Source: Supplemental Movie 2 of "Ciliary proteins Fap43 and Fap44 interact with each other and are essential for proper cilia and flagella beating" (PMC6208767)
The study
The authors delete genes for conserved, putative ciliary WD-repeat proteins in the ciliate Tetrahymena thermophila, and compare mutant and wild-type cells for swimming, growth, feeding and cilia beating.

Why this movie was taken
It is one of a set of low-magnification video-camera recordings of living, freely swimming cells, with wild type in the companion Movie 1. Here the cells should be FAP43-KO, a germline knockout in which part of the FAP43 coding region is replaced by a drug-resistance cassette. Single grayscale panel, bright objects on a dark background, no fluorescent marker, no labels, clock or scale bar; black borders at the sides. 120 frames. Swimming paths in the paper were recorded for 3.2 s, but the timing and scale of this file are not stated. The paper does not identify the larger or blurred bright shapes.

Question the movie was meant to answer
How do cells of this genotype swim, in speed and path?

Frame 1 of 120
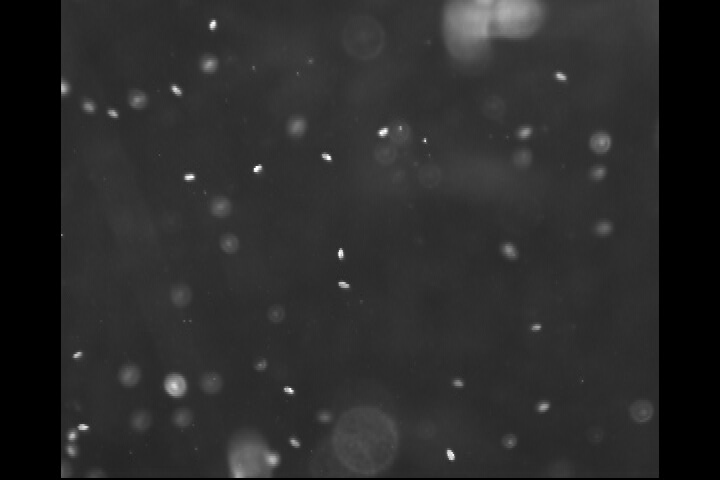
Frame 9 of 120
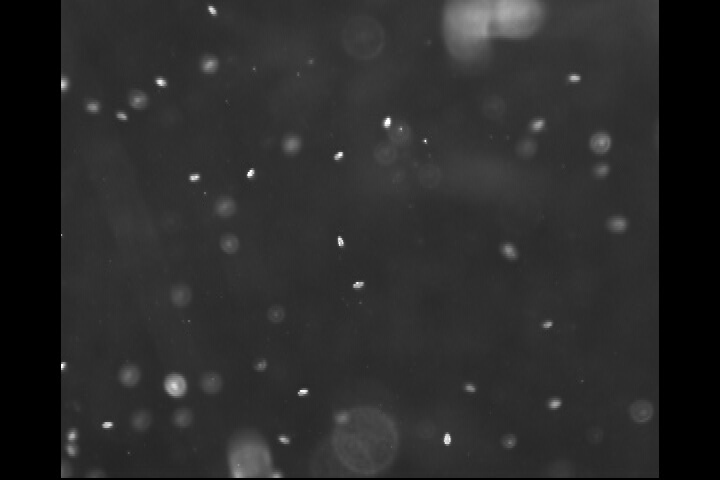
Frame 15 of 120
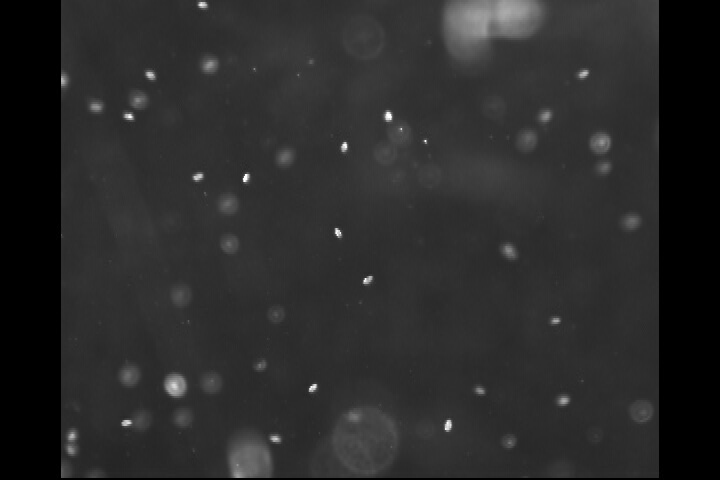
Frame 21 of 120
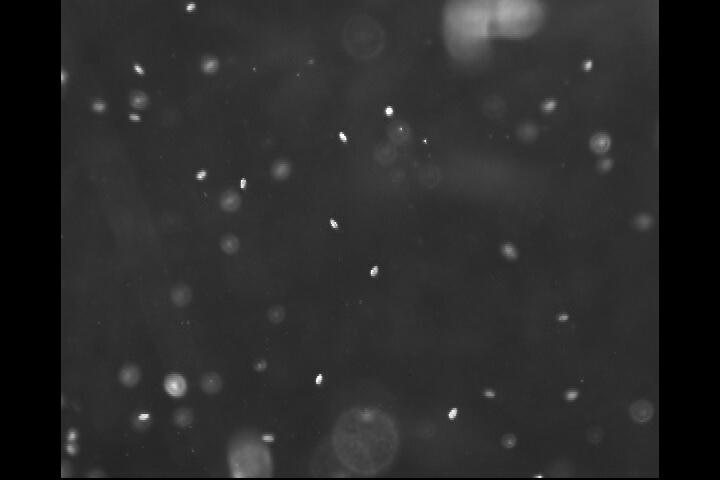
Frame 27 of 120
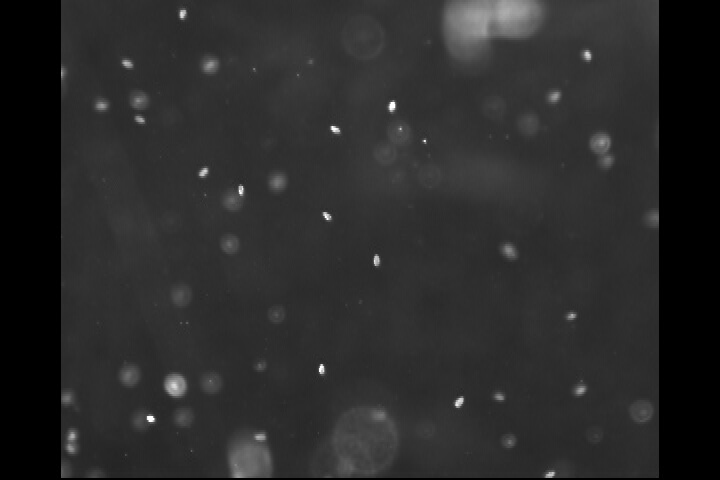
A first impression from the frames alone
Two separate cells circle in step, keeping nearly constant separation for a whole loop. Seen: both head right at the start, up near frame 27, left near 48, down near 67-72, down-right near 82-87, and right again near 105. They sit about 11-12 body lengths apart. By eye, that separation vector changes by only one to two body lengths while each cell travels roughly 15. After about frame 109 the central cell turns up, the lower one keeps going right, and the match breaks. The notes follow each cell but do not report this pairing. Bulk flow is unlikely because specks and discs nearby stay put. Inference: chance phase agreement is the simplest reading, since several cells circle. Nearly equal loop size, period and phase could instead reflect a shared cue, or recently divided sisters with the same asymmetry.

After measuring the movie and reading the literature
Two circling cells match for one loop
Two swimming Tetrahymena about 11 to 13 body lengths apart traced almost the same loop in step for about 100 frames, but this is one pair out of 15 possible pairs of circling cells in one recording, and an accidental match between cells that turn at similar rates is the likeliest, though not proven, reason.

The question is whether two Tetrahymena far apart really circled together, and whether that means anything. Two limits come first. This is one pair of 15 among six circling cells in one recording, chosen after viewing; and lineage, depth and a repeat of this field cannot be tested.

The match is in the pixels. The central and lower cells turn counterclockwise with headings a median of 4.7 degrees apart over frames 1-109. They start 119 pixels apart and are 131 apart at frame 97, with bodies of about 11 pixels. The separation changes by at most two body lengths while each travels about 17. Their headings part by 23 degrees near frame 41 and rejoin. The lower cell straightens near frame 97 without quite completing a turn, and the match is gone by frame 106. Discs and fixed spots stay put, so this is swimming, not drift.

Does it need a cause? Three circlers share nearly the same turn rate, 3.5-3.9 degrees per frame. Cells like this that happen to start in step stay in step for a loop. The upper-right cell would match the lower one for all 120 frames if its phase were shifted, so like loops are not special to this pair. The other three are 72-136 degrees out of phase with it.

The tests do not all favour luck. Giving each circler a random phase reproduces a run as long as this in 3-14% of trials, depending on tolerance, but a median difference as small in only 0.8%. Circlers from different recordings match for 50 frames at most. The pair's speeds also correlate at 0.86-0.90, both cells slowing when heading right.

A shared flow was the obvious reason for that. Four of six circlers slow when heading right, one does not, and one, nearly in phase with the pair, does the reverse. Yet over a full turn their loops drift in different directions, so no common flow is seen. A local cue remains possible. Sisterhood would explain like loops, not like phase. Hydrodynamic coupling at over ten body lengths is too weak by inference; the nearest opened work has artificial orbiters synchronising at close spacing with steep decay.

Other movies offer only eight pairs of wide circlers, none matched. The paper reports distance swum only; one loop appears uncommented in Fig. 1f, and Figs 2a, 4f and S4 hold no pair analysis.

Verdict: the paths are confirmed, with a slightly earlier break. Chance is likeliest at about 75%, with post-hoc choice doing much of the work. Synchrony as a phenomenon is not established, which is what 'not real' means here; the cause is untested.

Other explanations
1. Shared local cue (flow, light, gravity, chemical), about 14%. For: speed correlation 0.86-0.90, 0.56 after removing each cell's own heading dependence. Speed falls when heading right in 4 of 6 circlers (cosine coefficient -0.086 track 19, -0.112 track 22, -0.070 track 12, -0.117 track 28); it is near zero in track 0 (+0.008) and reversed in track 2 (+0.108). My first draft used only the pooled value of the other four, which hides that two of them share the pair's sign. Against: a leftward flow should carry loops left, but one-turn drift is +0.07 px/frame (right) for track 19, +0.29 for 2, -0.06 for 12, -0.41 for 28, +0.03 for 0, with no common direction; static spots stay within 4.4 px, though they may be stuck down. Track 2, only 20-23 deg out of phase, has the opposite speed pattern.
2. Sisters with like asymmetry, about 8%. Would explain like loop size but not like phase; lineage unrecorded, not testable.
3. Hydrodynamic coupling, about 2%. By inference only: with 20 um half-size, 150 um/s, about 350 um separation and r^-3 decay, the induced rotation is of order 0.001 rad/s, about a thousandth of the turning if the file runs near 30 frames/s (rate and scale not stated). The phase was not restored after frame 100, though it was after frame 41.
4. Drift or tracking artefact, <1%.

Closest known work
Nearest opened: PMC12690114: laser-steered colloids orbiting fixed points synchronise through flow, strongly at short spacing (12 um for about 1 um orbits), with r^-3 decay. Same: separate orbiters in phase. Differs: artificial feedback, many cycles and a measured distance dependence. What is left as new is only one unexplained pair of free cells for about one loop, not a phenomenon.
PMC3794946 (opened): Tetrahymena slowed and trapped at the water-air interface; its introduction cites circular swimming of bacteria near walls; no paired cells in the passages read.
PMC9776847 (opened): swimming paths of other Tetrahymena knockouts; distances only in the passages read.
PMC6284593 and PMC8622496, opened: ciliates at interfaces; searched terms gave no relevant passage. PMC8531007 (opened): helical Tetrahymena swimming; no match for circular paths.
Abstract only: PMC4113993, held Volvox flagella synchronise, degrading with distance; PMC5829160, orbits of two nearby microswimmers, using an artificial swimmer.
Titles and abstracts only were searched, so absence from print is weak.

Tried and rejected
Turn-rate correlation as evidence of coupling: 0.58 for the pair, but 0.76 for tracks 12 and 22, a median 119 deg out of phase.
Speed correlation: 0.91 at a 5-frame lag, and largely heading dependence within the pair; 0 of 105 same-time pairs reached 0.895 at that smoothing, about 4% reached 0.7, so the pair's 0.86 is high and counts against chance.
Time-shifted windows (80 frames, both cells turning >200 deg): 6/201 at the same time, all from this one pair, against 6/2010 shifted. The tenfold excess is one event, with overlapping windows.
Matched near-straight swimmers occur in two other movies (6 and 9 pairs) and are trivial.
Cross-movie null goes against chance but compares recordings with different loop sizes; the within-movie random-phase null keeps loop size and favours chance. Both are reported.
First-draft statements that straight swimmers cross 'without effect' and that other circlers show 'almost no' heading dependence were withdrawn: the first was not measured, the second hid mixed signs.
Five of six wide circlers turn counterclockwise: a separate matter, not pursued.

